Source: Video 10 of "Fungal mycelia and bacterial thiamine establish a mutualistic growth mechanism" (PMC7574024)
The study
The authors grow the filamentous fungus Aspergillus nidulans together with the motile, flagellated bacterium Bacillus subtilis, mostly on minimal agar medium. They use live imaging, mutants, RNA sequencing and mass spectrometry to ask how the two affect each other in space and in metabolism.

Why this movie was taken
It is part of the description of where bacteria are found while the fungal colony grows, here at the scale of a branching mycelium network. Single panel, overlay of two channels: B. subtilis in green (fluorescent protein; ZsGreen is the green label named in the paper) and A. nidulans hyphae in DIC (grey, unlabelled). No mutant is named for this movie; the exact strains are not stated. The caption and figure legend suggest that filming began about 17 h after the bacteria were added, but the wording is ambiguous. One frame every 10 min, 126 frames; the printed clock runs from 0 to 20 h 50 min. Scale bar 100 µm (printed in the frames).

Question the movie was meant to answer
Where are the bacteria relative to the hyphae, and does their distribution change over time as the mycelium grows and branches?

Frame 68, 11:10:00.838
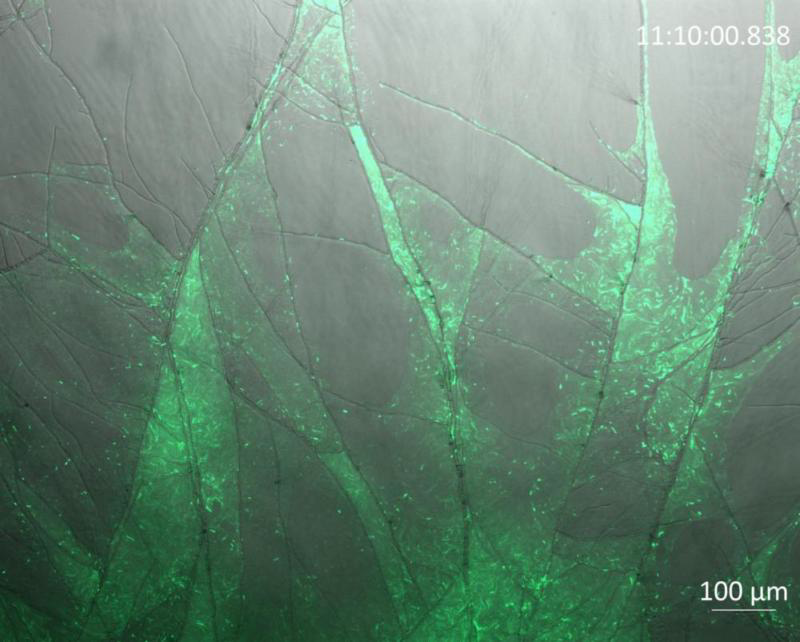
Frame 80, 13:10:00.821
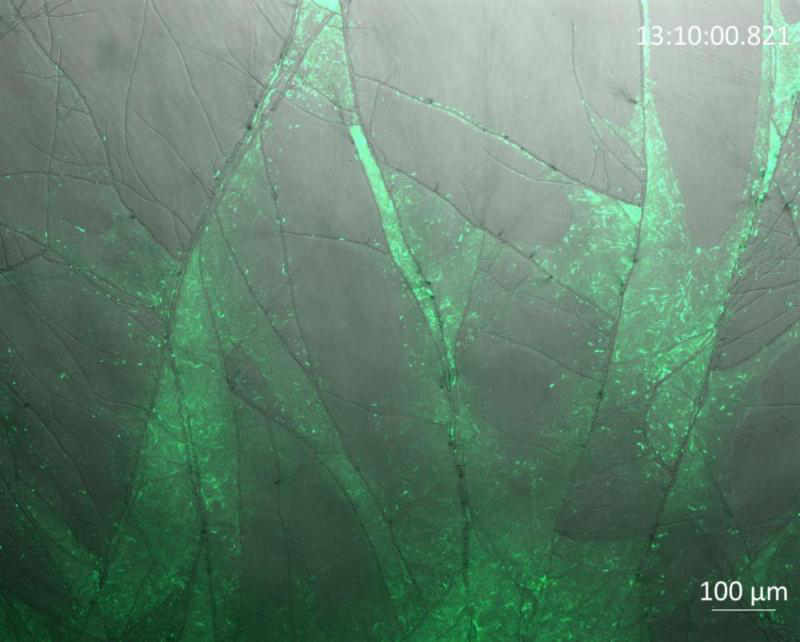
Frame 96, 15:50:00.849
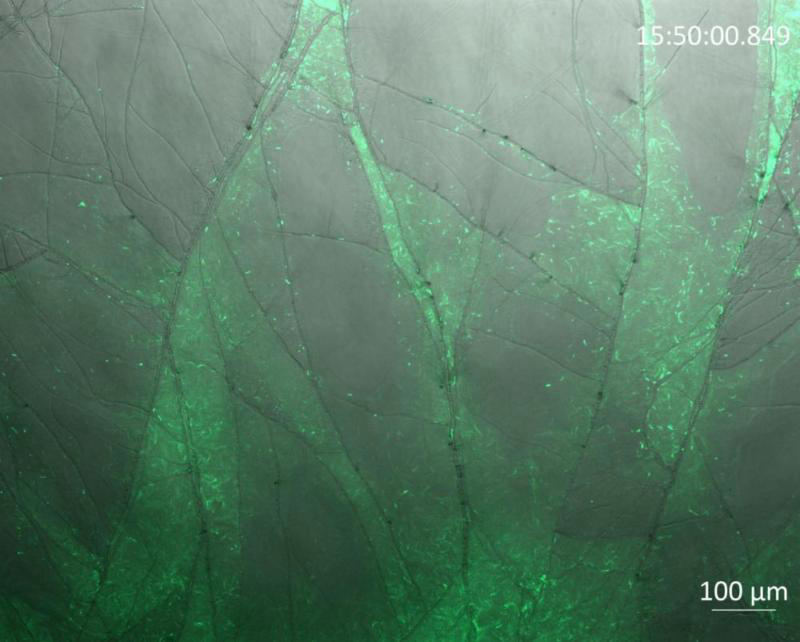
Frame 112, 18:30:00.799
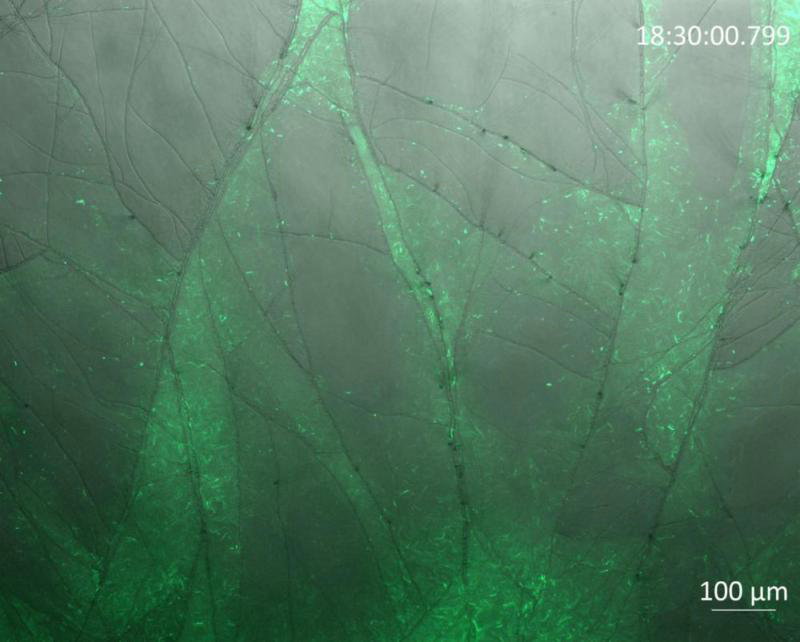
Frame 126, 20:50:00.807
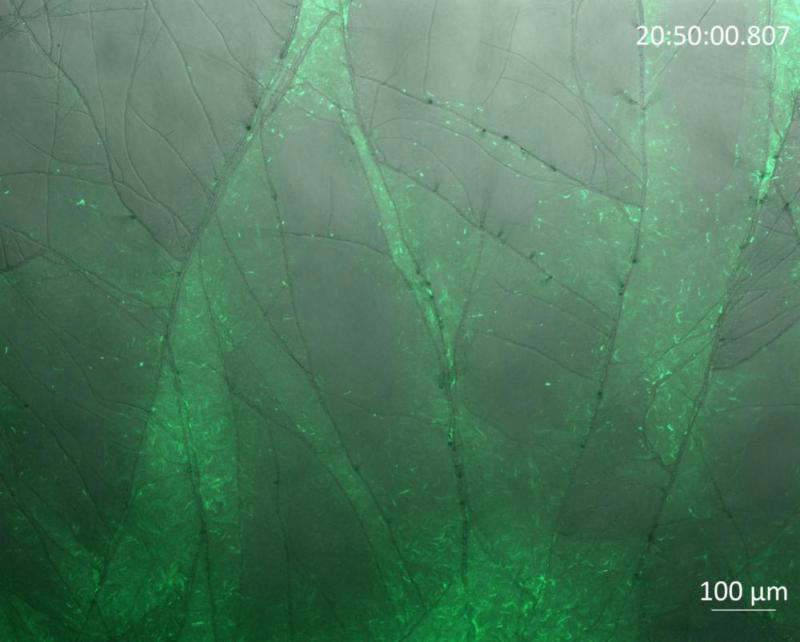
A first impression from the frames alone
Isolated bacteria stay in place for about 8 hours without visibly forming microcolonies. A small bright object, one or a few cells, appears in nearly the same place from about 12:30 to 20:50, and no obvious cluster grows around it. The notes record immobility, but the lack of visible local growth is a separate point: an actively growing B. subtilis cell would be expected to make a microcolony in that time. Inference: stranded cells may be growth-arrested, starved, sporulating or dead, so a thinning film could leave behind a non-growing bacterial deposit. Contact-sheet resolution cannot exclude one or two divisions.

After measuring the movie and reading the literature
Some stranded bacteria sit still without visibly multiplying
Among isolated bright bacterial spots between fungal threads, a minority stayed compact and in place for about eight hours and none of those followed grew into a colony, but others drifted, stretched or vanished, and similar non-growing bright cells appear when the bacterium grows alone.

The tests that would show arrest (viability, spore and growth reporters, rewetting) cannot be done on this movie, and its resolution cannot exclude one doubling in 8 h: a synthetic cell doubling every 8 h gave no reliable change, whereas doubling every 3.5 h or faster did. The claim therefore has to be narrow.

The object that prompted it is doubtful. Two candidates sit in the named area. One, on a hypha, is fixed and never grows, but is nearly white late in the movie and may be a refractile bead. The other is green, but creeps about 54 µm between frames 76 and 96, settles, and from about frame 115 stretches from 5 to 8-9 pixels while dimming. That could be slow chain growth, tilting or two cells parting. "In place from 12:30" is wrong for it.

A weaker general statement survives. Of 24 isolated green spots picked by rule at frame 76, 9 were lost, 3 moved and 12 stayed compact; five of those 12 nearly faded out, leaving 7 of 24 persistent for 8.3 h. None of the 15 that reached the end gained more than 1.5-fold in area. From later starts the picture is more mixed: 7 of 36 and 12 of 44 spots became longer, and 1 of 31 and 2 of 34 gained area. Spot D is still from about frame 86 and unchanged; spot C gains 38% in signal, less than a doubling.

The proposed cause is not supported. In V7, with no fungus and no retreating film, 5 of 5 bright compact spots did not grow over 6.7 h (0.91-1.25), while 8 dim ones grew a median 3.3-fold. They are not clipped, though they all brightened in the first ten frames and one also enlarged then, and the classes were set after looking. Non-growing bright cells therefore occur without the fungus. In V8, green colony area beside the fungus rose from 2,859 to 8,220 pixels in 6.7 h, so local growth is visible when it happens. V6 shows persistence (9 of 42, shifted control 1.4%), not size.

The source paper shows this movie only up to 12 h (Fig 2E) and reports more growth overall with the fungus (Fig S1); I found nothing on isolated non-growing cells. The nearest paper opened, PMC5296600, already reports quiescent B. subtilis left behind by swarms and suggests capillary immobilisation. What remains is a new setting, with arrest and its cause untested.

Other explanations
(1) Named immobile spot is a refractile bead on the hypha. For: nearly white late, constant point size, sits on a hypha. Against: more green excess at frames 60-80; colour compression. About 45% for that one spot; not for C or D.
(2) Slow or thread-like growth. For: green spot A lengthens 5 to 8-9 px; E lengthens before fading; 7 of 36 and 12 of 44 spots longer; V7 cells grow as chains. Against: several lengthenings come with falling peak, which inflates length; tilt or separation fits too. About 50% for A.
(3) Daughters leave by swimming, hiding growth. For: swimmers are present in this system. Not testable at 10-min intervals. About 20%.
(4) Stranding by draining film or capillary pinning explains stopping. For: published for swarms; spots move then settle. Against: film not measured. About 50% for stopping; not needed for lack of growth, since V7 has it with no fungus.
(5) Turnover of different cells at one place. Against: stable position and shape over dozens of frames. About 5% for D.
(6) Bleaching, focus or scaling hides growth. For: background rises; DIC edge contrast falls from 10.4 to 5.9; five 'compact' spots faded out. Against: D peak 75 to 69, C brightens. About 15%.
(7) Spores, dead or lagging cells: compatible, untestable.

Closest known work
Nearest: PMC5296600 (opened at keyword passages). B. subtilis swarms leave behind relatively quiescent, non-multiplying descendants, and the authors suggest capillary forces in thin films immobilise separated cells. Same: left behind, immobile, not multiplying. Differs: no fungus, molecular growth markers, dense monolayer. Left as new here: only the fungal-network setting and per-spot hours-long persistence, without proof of arrest.
PMC7798453 (opened): B. subtilis settles on Aspergillus niger hyphae through matrix; motility genes reduced in attached cells. Differs: hyphal biofilm, not lone cells on agar.
Abstracts only: PMC4403855 (chain loops at colony edge), PMC4366234 (growth-rate heterogeneity), PMC2377270 (division followed by GFP dilution in E. coli), PMC6824842 (survival in microdroplets).

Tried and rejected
Colour-difference tracking: 16-px colour blocks. Low-threshold field tracking: 1,656 spots including hyphal edges. First field-wide set (43 of 84 persist, shifted control 13.5%, median length ratio 1.41): includes film texture and contrast-dependent lengths, replaced by the rule-picked test. E's late 14 px length: near noise. V6 areas: automatic measure returned zeros. Stage drift ruled out; uniform defocus made unlikely by spot D.

